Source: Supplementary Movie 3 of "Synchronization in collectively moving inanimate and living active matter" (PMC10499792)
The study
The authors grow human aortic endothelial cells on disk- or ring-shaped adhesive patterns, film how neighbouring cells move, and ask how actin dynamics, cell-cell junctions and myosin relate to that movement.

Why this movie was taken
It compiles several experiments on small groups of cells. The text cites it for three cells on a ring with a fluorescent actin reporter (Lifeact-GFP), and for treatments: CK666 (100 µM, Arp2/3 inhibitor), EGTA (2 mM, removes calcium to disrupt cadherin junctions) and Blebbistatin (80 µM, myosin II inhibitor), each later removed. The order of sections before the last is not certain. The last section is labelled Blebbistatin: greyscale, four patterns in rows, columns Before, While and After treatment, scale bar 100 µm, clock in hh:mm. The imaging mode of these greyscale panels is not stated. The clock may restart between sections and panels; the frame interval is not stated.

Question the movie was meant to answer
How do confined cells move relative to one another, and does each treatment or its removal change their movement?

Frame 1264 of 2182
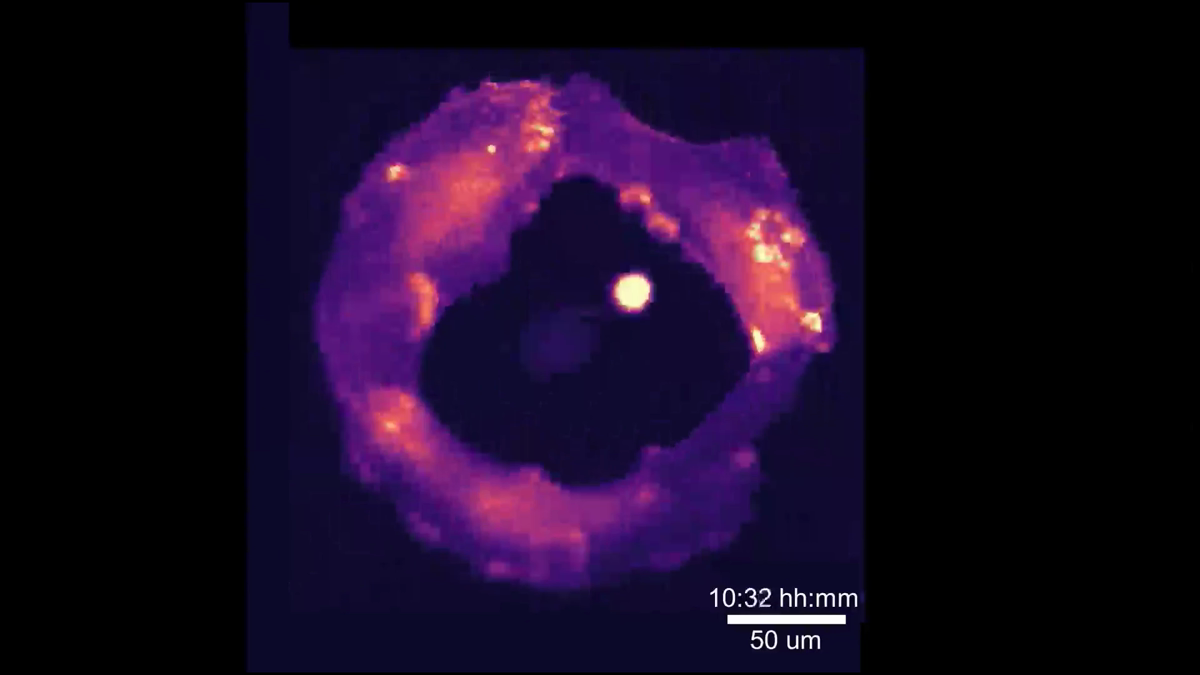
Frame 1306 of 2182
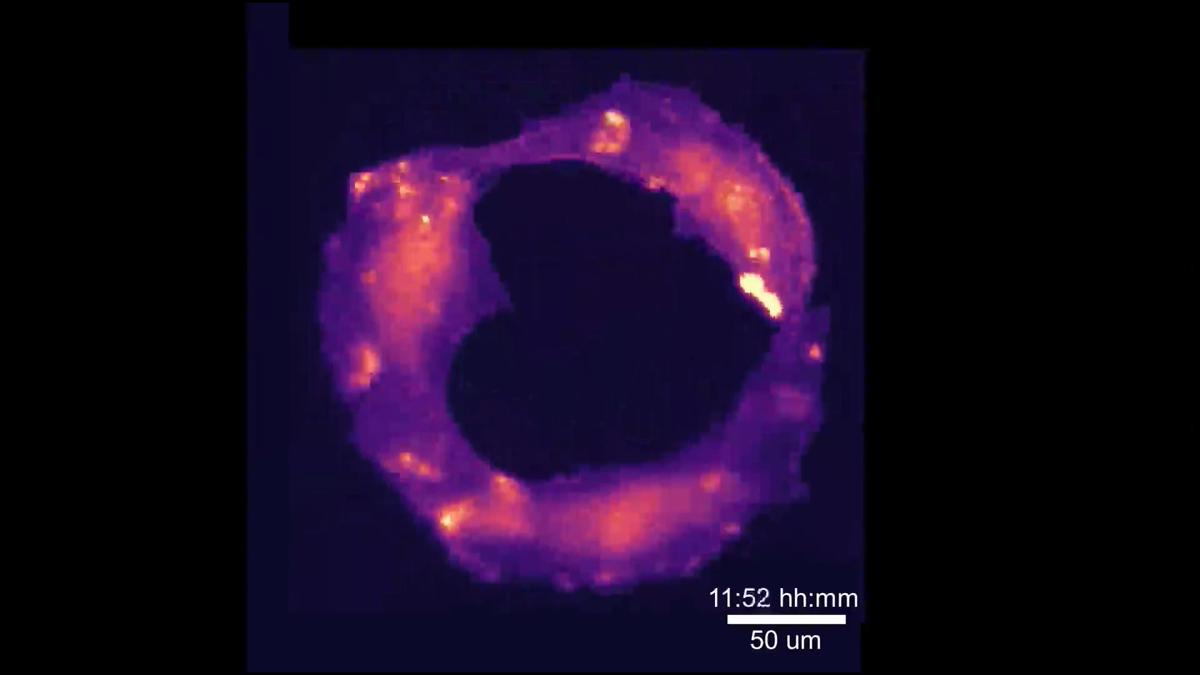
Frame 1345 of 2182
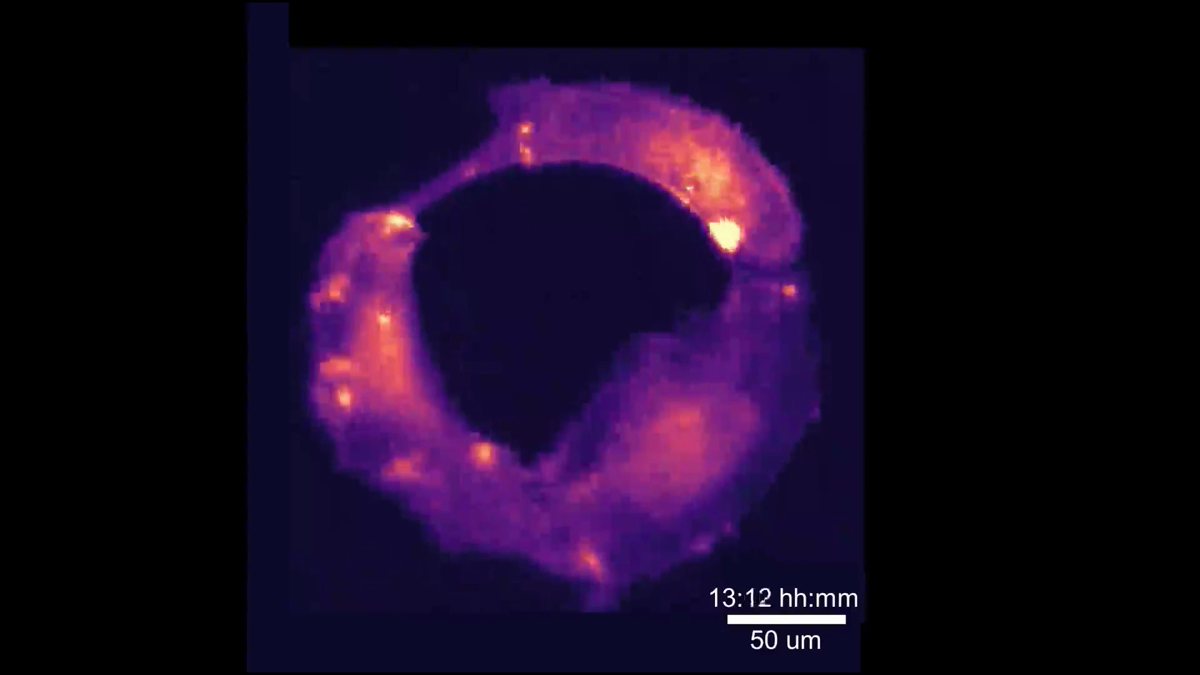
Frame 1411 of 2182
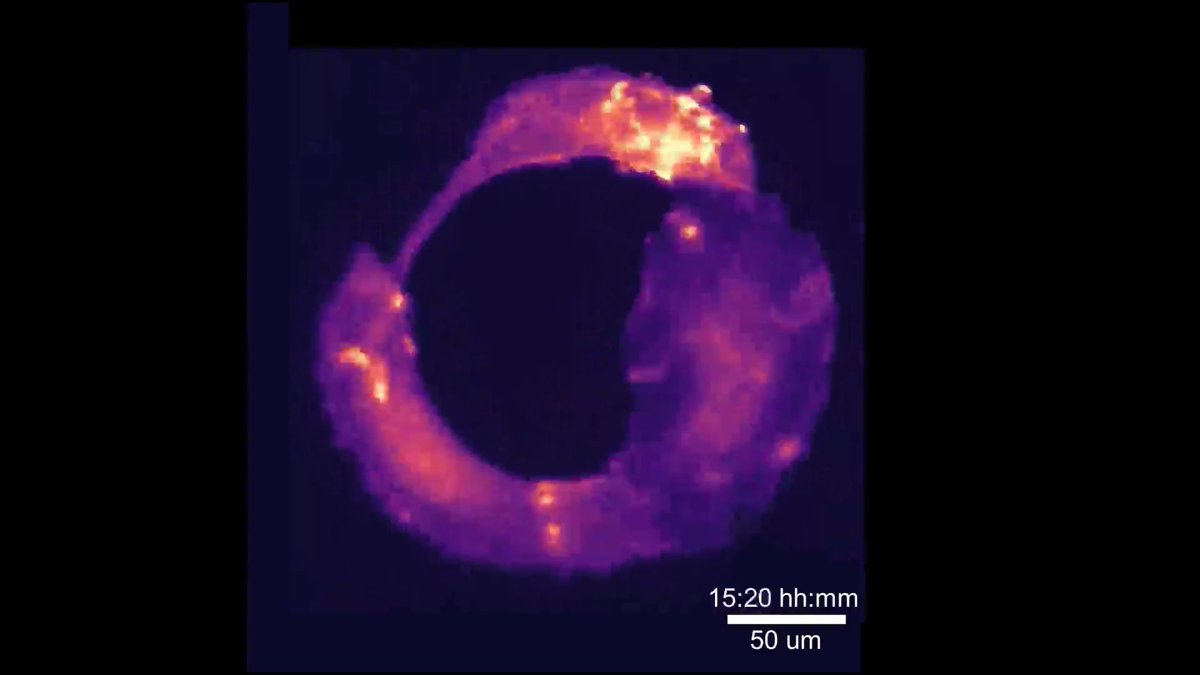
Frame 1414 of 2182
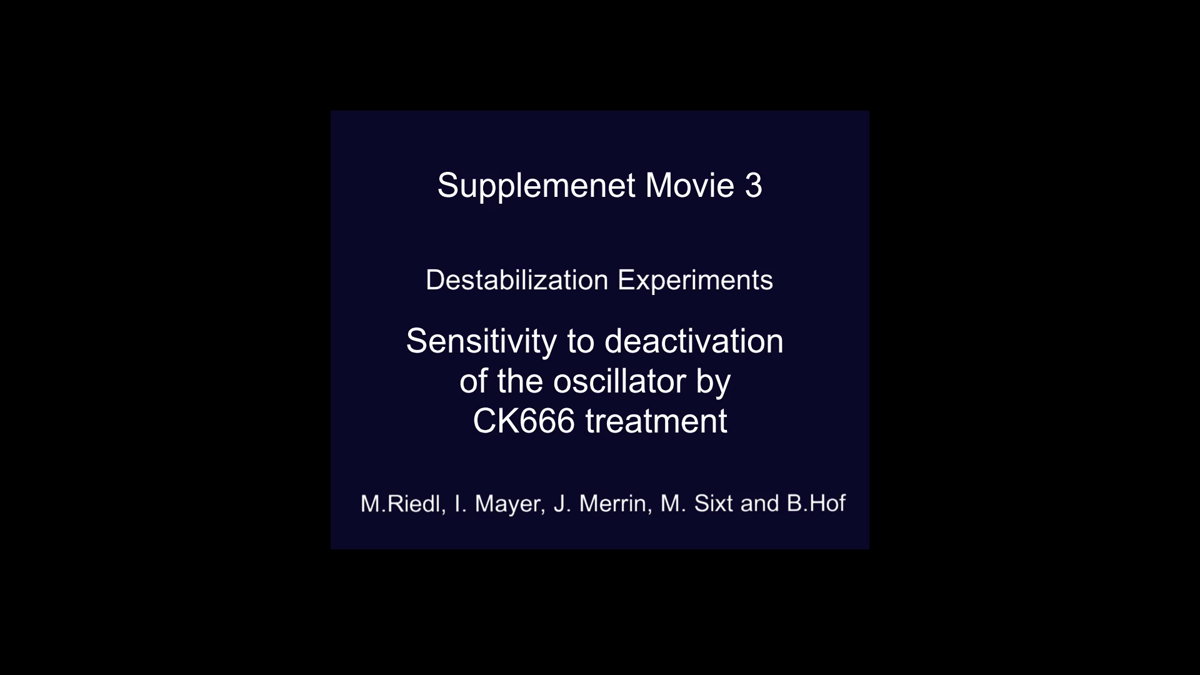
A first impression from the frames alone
One inner-edge actin line may connect the front tether to the rear actin focus. Seen: at 12:56–13:12 a thin, smooth actin-rich line follows this cell's inner edge. It runs from the strand held by the leader back to the intense rear focus, which sits at the inner corner and not across the whole rear. At 11:44–11:52 the focus is elongated along the same edge. Inference: the focus could be the anchored end of a contractile cable that carries load from the leader through the cell. That would explain why a very bright rear advances little: the cable would be stretched at one end and held at the other. The notes treat the strand and the focus as separate structures. Lifeact cannot show tension or myosin.

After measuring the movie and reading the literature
Edge actin line is real; focus came earlier
In one blood-vessel cell moving round a ring, a thin line of actin runs along the inner edge from a stretched front strand back towards a bright spot at the rear, but the spot was there well before the strand formed and kept moving forward, so this one cell gives no support for the idea that the spot is the held end of a stretched cable.

The decisive tests, laser cutting and imaging of myosin and adhesions, cannot be run on this movie. What follows concerns one cell on one ring.

The reader saw a thin actin line along a follower's inner edge, from the strand held by the leader to a bright rear focus, and proposed that the focus is the held end of a stretched cable, explaining a rear that hardly advances.

The line is real. At 12:08-12:56 a rim peak covers on average 91% of this edge at 60-95 deg, against 11% on other cells' edges in the same frames, although the detector scores 24-38% in earlier frames. Runs of at least 30 degrees occur in 6 of these 7 frames. The last stretch to the focus is only partly resolved; one frame looks continuous by eye. After 13:00 the line becomes patchy over the cell body but persists nearer the strand. The focus sits at the inner corner and is elongated along the edge.

The explanation fails on order of events. The focus is bright and edge-elongated at 09:44-09:52, with a broad front, and is tracked at similar signal from about 8 h. Narrowing begins near 10:32. Nor is the rear held: it moves 12.8-18.5 deg/h afterwards, against 23.6 before, comparable to the strand's thinnest point.

Several results speak the other way. The rear did slow, to 13.7 deg/h, as the strand formed. Long lines are much rarer before narrowing: 3 of 20 frames. From 10:32 to 13:44 a thinner strand weakly accompanies a brighter focus (raw rho -0.39, p 0.06; detrended -0.31, p 0.14), though over the full period the detrended value is -0.01; saturation limits both.

Still, a line can form without a strand: the same cell shows a 46-degree line at 08:32, and both single cells viewed closely, one each in Movies 1 and 2, have smooth lines on concave or tapered edges; the Movie 1 cell has foci on such lines (by eye).

Best reading, inferred, about 70%: an ordinary concave-edge arc, favoured by the strand's shape, meets an older trailing-corner focus. Invaginated arcs with myosin II are known on micropatterns (PMC8391736), and peripheral cables join endothelial leaders and followers (PMC4776176). Only this arrangement in one cell is new. A later load on the focus is not excluded.

In what I read of the source paper there is no line, strand or focus; Fig. 1d ends at 10 h, before the strand.

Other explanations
1) As proposed: focus is the anchored end of a cable stretched by the leader and holds the rear (~8%). For: line spans strand to near the focus; rear slows during strand formation; strand thickness versus focus signal at 10:32-13:44, raw rho -0.39 (p 0.06), first differences -0.38 (p 0.07), detrended -0.31 (p 0.14), n=24. Against: focus predates strand; rear moves on; over 10:32-15:20 raw rho -0.69 drops to -0.01 detrended and -0.20 in first differences, n=36; over 11:44-13:44 rho is -0.14 raw, n=16. Saturation weakens all of these.
2) Weaker link: an older focus later becomes one end of a loaded edge arc (~20%, overlaps the best reading). For: line most continuous after the strand forms, 6 of 7 frames. Against: no specific observation; needs cutting.
3) Folded or thick free edge, or codec edge sharpening (~7%). For: line is at the resolution limit. Against: other edges in the same frames score 11%.
4) Focus is a recurring actin-wave hot spot (~30%, compatible with the best reading). For: waves recur in these cells and focus signal varies several-fold. Not tested by wave timing.

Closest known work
Nearest, PMC8391736 (opened, passages): U2OS cells on micropatterns form invaginated actin arcs with myosin II, set by line and surface tension. Same: smooth actin line on a concave free edge. Differs: single cells; no leader strand or rear focus in the passages read. 
PMC4776176 (opened, passages): endothelial leaders connect to followers through peripheral actin cables. Same: leader-follower cable in endothelium. Differs: immunostaining, not traced to a rear focus in the passages read. 
PMC6863396 (opened, passages): RhoA-dependent rear F-actin promotes retraction in 3D. Differs: not a held rear, no edge line. 
PMC4714978 (abstract only): arcs fuse into bundles that tension adhesions. 
Left as new: only the one-cell arrangement of strand, edge line and older rear focus.

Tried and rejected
Unrolling by nearest boundary point was aliased; replaced by smoothed normals. The 10-degree rim contrast was noisy because bright cell body lies behind the rim; replaced by a local-peak test. The raw thickness-intensity correlation (rho -0.49, p 0.001, n=41; -0.69, n=36) is not kept as evidence because it vanishes when detrended over the full period; the shorter 10:32-13:44 window stays weakly negative and is listed against my reading. First tracking script failed, rerun in a check. After ~13:30 the focus detector also catches moving ruffles (residual 4.1 deg); before 8 h the track is loose (residual 7.5 deg). Cell identity before 09:44 rests on the continuous track.

